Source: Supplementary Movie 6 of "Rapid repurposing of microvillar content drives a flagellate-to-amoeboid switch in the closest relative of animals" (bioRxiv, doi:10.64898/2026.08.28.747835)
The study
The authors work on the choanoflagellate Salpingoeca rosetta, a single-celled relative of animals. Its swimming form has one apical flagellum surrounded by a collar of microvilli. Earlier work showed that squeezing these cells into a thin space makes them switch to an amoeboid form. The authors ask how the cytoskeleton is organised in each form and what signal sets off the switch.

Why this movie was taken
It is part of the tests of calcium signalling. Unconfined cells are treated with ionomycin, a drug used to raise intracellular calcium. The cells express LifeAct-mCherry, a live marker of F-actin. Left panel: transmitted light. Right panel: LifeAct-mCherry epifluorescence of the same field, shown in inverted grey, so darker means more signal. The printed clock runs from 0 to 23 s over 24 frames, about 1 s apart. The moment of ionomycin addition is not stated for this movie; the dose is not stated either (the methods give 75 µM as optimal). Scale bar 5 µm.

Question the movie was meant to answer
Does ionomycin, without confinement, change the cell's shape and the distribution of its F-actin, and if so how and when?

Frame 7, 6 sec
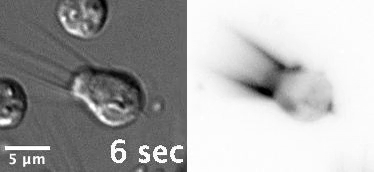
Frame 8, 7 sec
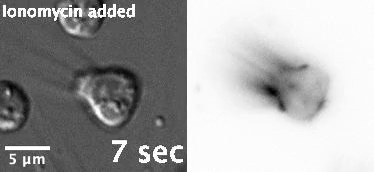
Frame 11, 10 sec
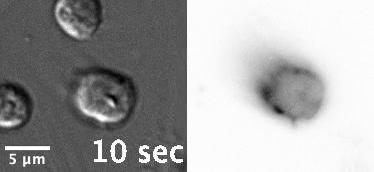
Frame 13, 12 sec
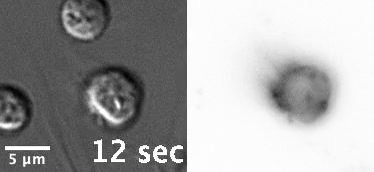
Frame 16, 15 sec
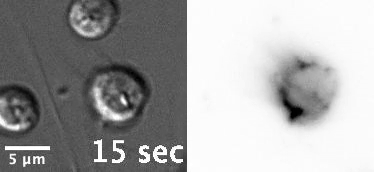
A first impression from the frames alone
LifeAct signal leaves the collar within seconds while the total is nearly constant, faster than end-wise disassembly would easily explain. Seen: two sharp flanks at 6 s become faint streaks at 7-8 s and a thinning haze by 10-12 s, while the body interior and rim gain signal. The notes' measurements put the apical extra-body share at about a third before the label, just over a fifth at 10 s and 13% at 23 s, with little change in total. Established: calcium-activated severing proteins such as villin or gelsolin can break microvillar bundles in other cells. Inference: severing, collapse or whole-bundle retraction fits better than slow loss from filament ends, and the lasting rise in diffuse body signal suggests some LifeAct returned to the cytoplasm. Tilt at drug addition could exaggerate the speed.

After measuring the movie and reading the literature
Actin label moves from collar into cell
In the one labelled choanoflagellate filmed, actin label leaves the collar for the cell body after ionomycin with little overall loss, but the paper's own figure dates a matching image more than 20 seconds later than the movie clock does, so the speed is uncertain.

What is missing comes first: there is one labelled cell, no vehicle movie, no volume stack and no membrane marker, so neither the drug as cause nor any molecular mechanism is tested here. 

A choanoflagellate collar is a ring of actin-filled microvilli. In this one cell the LifeAct signal does move from collar to body. Apical light outside the body outline falls from 37% to 34% at the ionomycin label, 19% four frames later and 14% at the end; total signal rises 5% at the label and ends 10% below that. Bleaching, clipping and repeated frames do not explain this. 

The first second needs correcting. The sharp flanks vanish between frames 7 and 8, but mean collar signal does not fall. A neighbour blurs in the same frame, and it is the largest jump in the film. Some of that change is therefore focus or position. Real depletion follows: it persists after the neighbour is sharp again, is mostly distal-first, and a rim appears on the basal half. Against this reading, core brightness jumps and the outline shrinks in a single frame, as tilt would give, and the distal front briefly rebounds. 

Speed is the weak point. Fig. 2J seems to show this same cell; by eye, its '00:35' image matches frame 21 or a neighbour, which the movie dates to about 13 s after the label. The companion ionomycin movie has three black frames at addition. In it, collars are visible by eye in about 11 of 12 cells before the drug, 9 of 12 about 10 s after it and 1-2 of 12 about 31 s after it. Missing time at addition, or a longer frame interval, is likely but inferred; this could also be a fast cell, since 1-2 of the 12 lack clear streaks within about 4 s. So the front retreat of 0.6 um per frame is not a secure rate, and a threshold front in blurred light is not a filament length. 

Mechanism: distal-first loss does not favour uniform cutting in place, but sliding, severing, tip loss and probe exchange remain open. The authors' cryo-ET shows bundles entering the body and fragmentation, a one-minute ionomycin cell has a cortex and no microvilli, and their Discussion proposes villin-like dismantling. They warn that LifeAct exchanges. Ionomycin-induced microvillar retraction is known in starfish oocytes. 

Conclusion: a real redistribution in 1 of 1 cell and already the source paper's message; the rate-based case for severing is not established. The by-product is a likely clock mismatch that acquisition metadata could settle.

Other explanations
1. Tilt of the whole cell explains everything: about 12%. For: area 3870 to 3424 px by frame 9, core jump 72 to 98 in one frame, total conserved. Against: mean distal signal intact at frame 8; residual streaks stay in-plane near the same axis (212-225 degrees) to the end; basal rim appears. Rounding (length down, width 6.4 to about 7.1 um) fits but is within mask scatter (6.4-6.8 before drug). 
2. Tilt or defocus exaggerates the first step: about 85%. 
Mechanisms, not separated by the movie; rough weights, all inference, may overlap: 
3. Whole-bundle sliding or retraction, about 45%. For: cryo-ET bundles in body, distal-first loss. Against: no bundle is tracked here. 
4. Calcium-activated severing as a major step, about 30%. For: precedent; cryo-ET legend says 'fragmented'. Against as sole cause: distal-first rather than uniform loss. 
5. Pure end disassembly, about 15%. Against: 0.6 um/frame is fast for unassisted ends (established knowledge). For: tips do go first, the front is only a threshold on blurred light, and if 35 s covers 13 frames the rate is about 0.2 um/s (inference). 
6. LifeAct exchange without actin transport: not excluded; the authors say such probes bind and unbind. 
7. Bleaching or display scaling: under 5%.

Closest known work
Nearest: the source preprint (opened) - same transfer, apparently same cell, same severing idea. Left as new: only the per-frame share and the movie/figure time mismatch. 
PMC7895527 (opened): S. rosetta confinement; microvilli persist, then are resorbed over minutes; LifeAct in blebs; switch then reported calcium-independent; no ionomycin collar result in the passages read. 
PMC3377674 (opened): ionomycin makes starfish oocytes retract microvilli with loss of surface actin and inner polymerisation, seen at 5 min; same class of response, different cell, coarser timing. 
PMC10018140 (abstract only): LifeAct imaging of Salmonella brush-border effacement; different trigger. 
Villin papers cited by the source (refs 63, 64): not opened.

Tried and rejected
Bleaching, clipping, duplicate frames: do not explain it. Fluorescence-threshold body mask: included the collar, replaced. Core brightness as proof of cytoplasmic LifeAct: rejected, because it drifts 95 to 68 before the drug and cortex or overlaid collar adds to it. Movie 2 axial profiles: bad crop, not used. Stereocilia search: nothing closer. Could not run: pixel registration with Fig. 2J, vehicle comparison, tilt test in 3D.

